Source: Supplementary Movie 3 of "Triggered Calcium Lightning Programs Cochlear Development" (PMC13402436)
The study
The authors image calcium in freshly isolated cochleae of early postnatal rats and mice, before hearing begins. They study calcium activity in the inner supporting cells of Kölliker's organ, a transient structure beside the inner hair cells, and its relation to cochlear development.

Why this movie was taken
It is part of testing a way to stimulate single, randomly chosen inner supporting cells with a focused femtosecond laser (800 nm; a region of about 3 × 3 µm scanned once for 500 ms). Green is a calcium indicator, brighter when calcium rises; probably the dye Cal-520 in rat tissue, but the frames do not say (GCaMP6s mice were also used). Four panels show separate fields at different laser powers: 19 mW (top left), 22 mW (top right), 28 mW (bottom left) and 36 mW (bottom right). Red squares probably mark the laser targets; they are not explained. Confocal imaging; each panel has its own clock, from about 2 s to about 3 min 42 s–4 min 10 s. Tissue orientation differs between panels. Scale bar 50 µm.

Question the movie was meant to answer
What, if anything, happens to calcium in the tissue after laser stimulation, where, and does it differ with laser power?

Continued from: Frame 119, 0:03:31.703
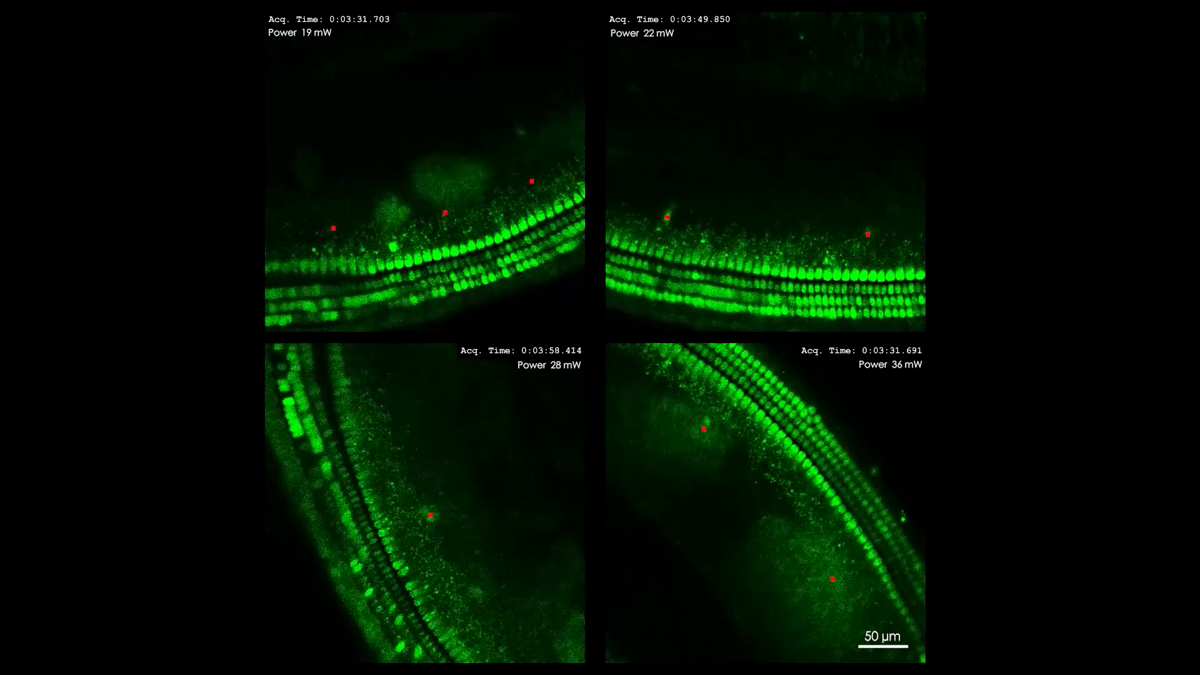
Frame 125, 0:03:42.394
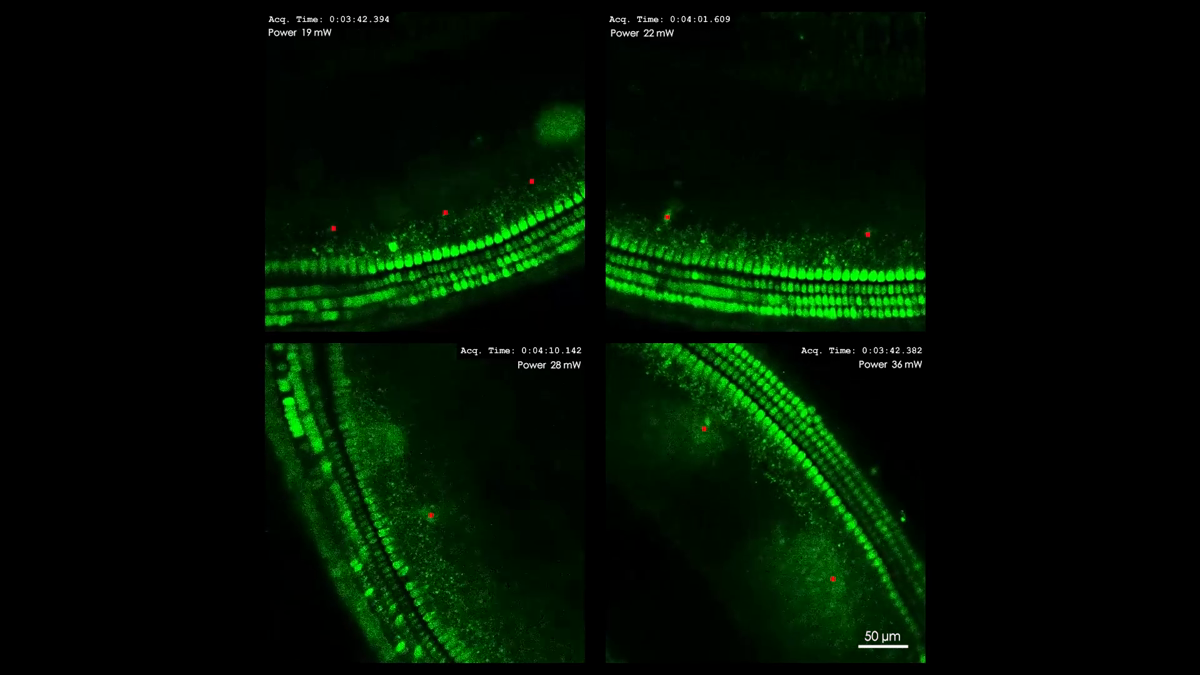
The supporting cells keep producing spontaneous calcium waves to the end, most clearly where the laser failed to evoke any. At 19 mW the earlier patches fade over about 10 s as calcium is cleared. Meanwhile a new one, absent at 217 s, spanned about 30–35 µm by 219 s and at least 45 µm by 222 s, where the field cuts it off. It lies about 65 µm from the nearest target, so it is probably spontaneous.

At 28 mW, a small patch about 90 µm from the target came and went within about 6 s. Another then arose near the inner hair cells, at a similar distance, and widened to about 40–45 µm; the struck cell's surroundings stayed quiet. At 22 mW one target keeps its halo. At 36 mW both territories stay raised, but their cycling has almost died away, so the process that sustained it is probably weakening.

Overall, prompt waves began at all three targets at 28 and 36 mW, only weak or delayed ones at 22 mW, and none attributable to the laser at 19 mW. This suggests a threshold, though targets are few. Inner hair cells show no clear change.

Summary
Inner supporting cells of Kölliker's organ form a sheet in which one active cell can recruit its neighbours. Other work on prehearing cochleae attributes this to ATP release, P2Y1 receptors and calcium stores (PMC7015667), with gap junctions probably helping; the movie shows only the calcium.

The laser probably fired between about 9 and 13 s, when every clock skips 3.4–4.5 s. By 13–14 s, calcium had risen at the 28 mW target and both 36 mW targets, then spread at roughly 4–12 µm/s. The 36 mW waves met by about 24 s. The 28 mW wave slowed, and its territory was almost at rest by 44–49 s except for the struck cell. At 36 mW calcium fell but cycled and stayed raised: about every 20 s until about 110 s, then every 12–13 s in patches within two territories around the targets, fading only near the end. At 22 mW, faint streaks stayed local at first; one target had a weak wave near 60 s, and full waves began at the two targets by about 111 s and 153 s. The 28 mW site fired weakly near 110 and 157 s and strongly from about 188 s. At 19 mW the targets started nothing, while untargeted, probably spontaneous waves continued to 222 s.

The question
The movie answers partly. Calcium rises first at the targeted supporting cells and spreads through Kölliker's organ, and the response differs with power: prompt waves at 28 and 36 mW, weak local rises at 22 mW, nothing attributable to the laser at 19 mW. The frames at 13–24 s show this best; 19.5 s has all four outcomes together. Later frames (44 s, 2:12, 3:42) show persistent halos at 28 and 36 mW and at one 22 mW target, and lasting calcium elevation at 36 mW. A threshold between 22 and 28 mW for prompt waves is plausible but unproven: each power has one field and one to three targets, spontaneous activity is frequent, and focal depth and cell state may differ. The late waves cannot be firmly assigned to the laser; another movie of this study, without laser targets, also shows frequent waves, many of them tens of micrometres across.

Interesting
1. Struck sites at 22 and 28 mW launched waves 45–180 s after the laser, the 28 mW site three times. A mild leak or injury may hold those cells near threshold. In another movie of this study, targets in octanol (a gap junction blocker) kept lasting halos while calcium did not spread, so a halo does not require a wave. Confidence is low to moderate, because untargeted waves also arise. Compare wave rates at many struck and sham sites, adding a membrane-damage dye.

2. At 36 mW the territories did not return to rest but oscillated, speeding from about 20 to 12–13 s. The rhythm is clear here, absent from the hair cells, and not seen in the untargeted movie. Cells beside the targets peaked later than cells 40–60 µm away, so the struck cells are probably not the pacemakers. Lasting ATP may drive local store cycles, or the tissue may be damaged. Apply apyrase or a P2Y1 blocker after the first wave, and check whether single-target 36 mW fields also oscillate.

3. Inner hair cells beside large waves showed no clear calcium change, although such waves are known to drive them. The 28 mW field tests this best, because its hair cells are not saturated: they changed by only a few percent while adjacent supporting cells rose by about 70%. Many hair cells at 19 and 22 mW are too bright to show a rise, and small rises at 36 mW could be light from neighbours. Other work found that inner hair cell calcium transients are brief, lasting under about a second (PMC6077211), so sampling every 1–2 s could miss them. I am confident only that no change is visible here. Patch-clamp hair cells, or image them faster with less indicator, during evoked and spontaneous waves.

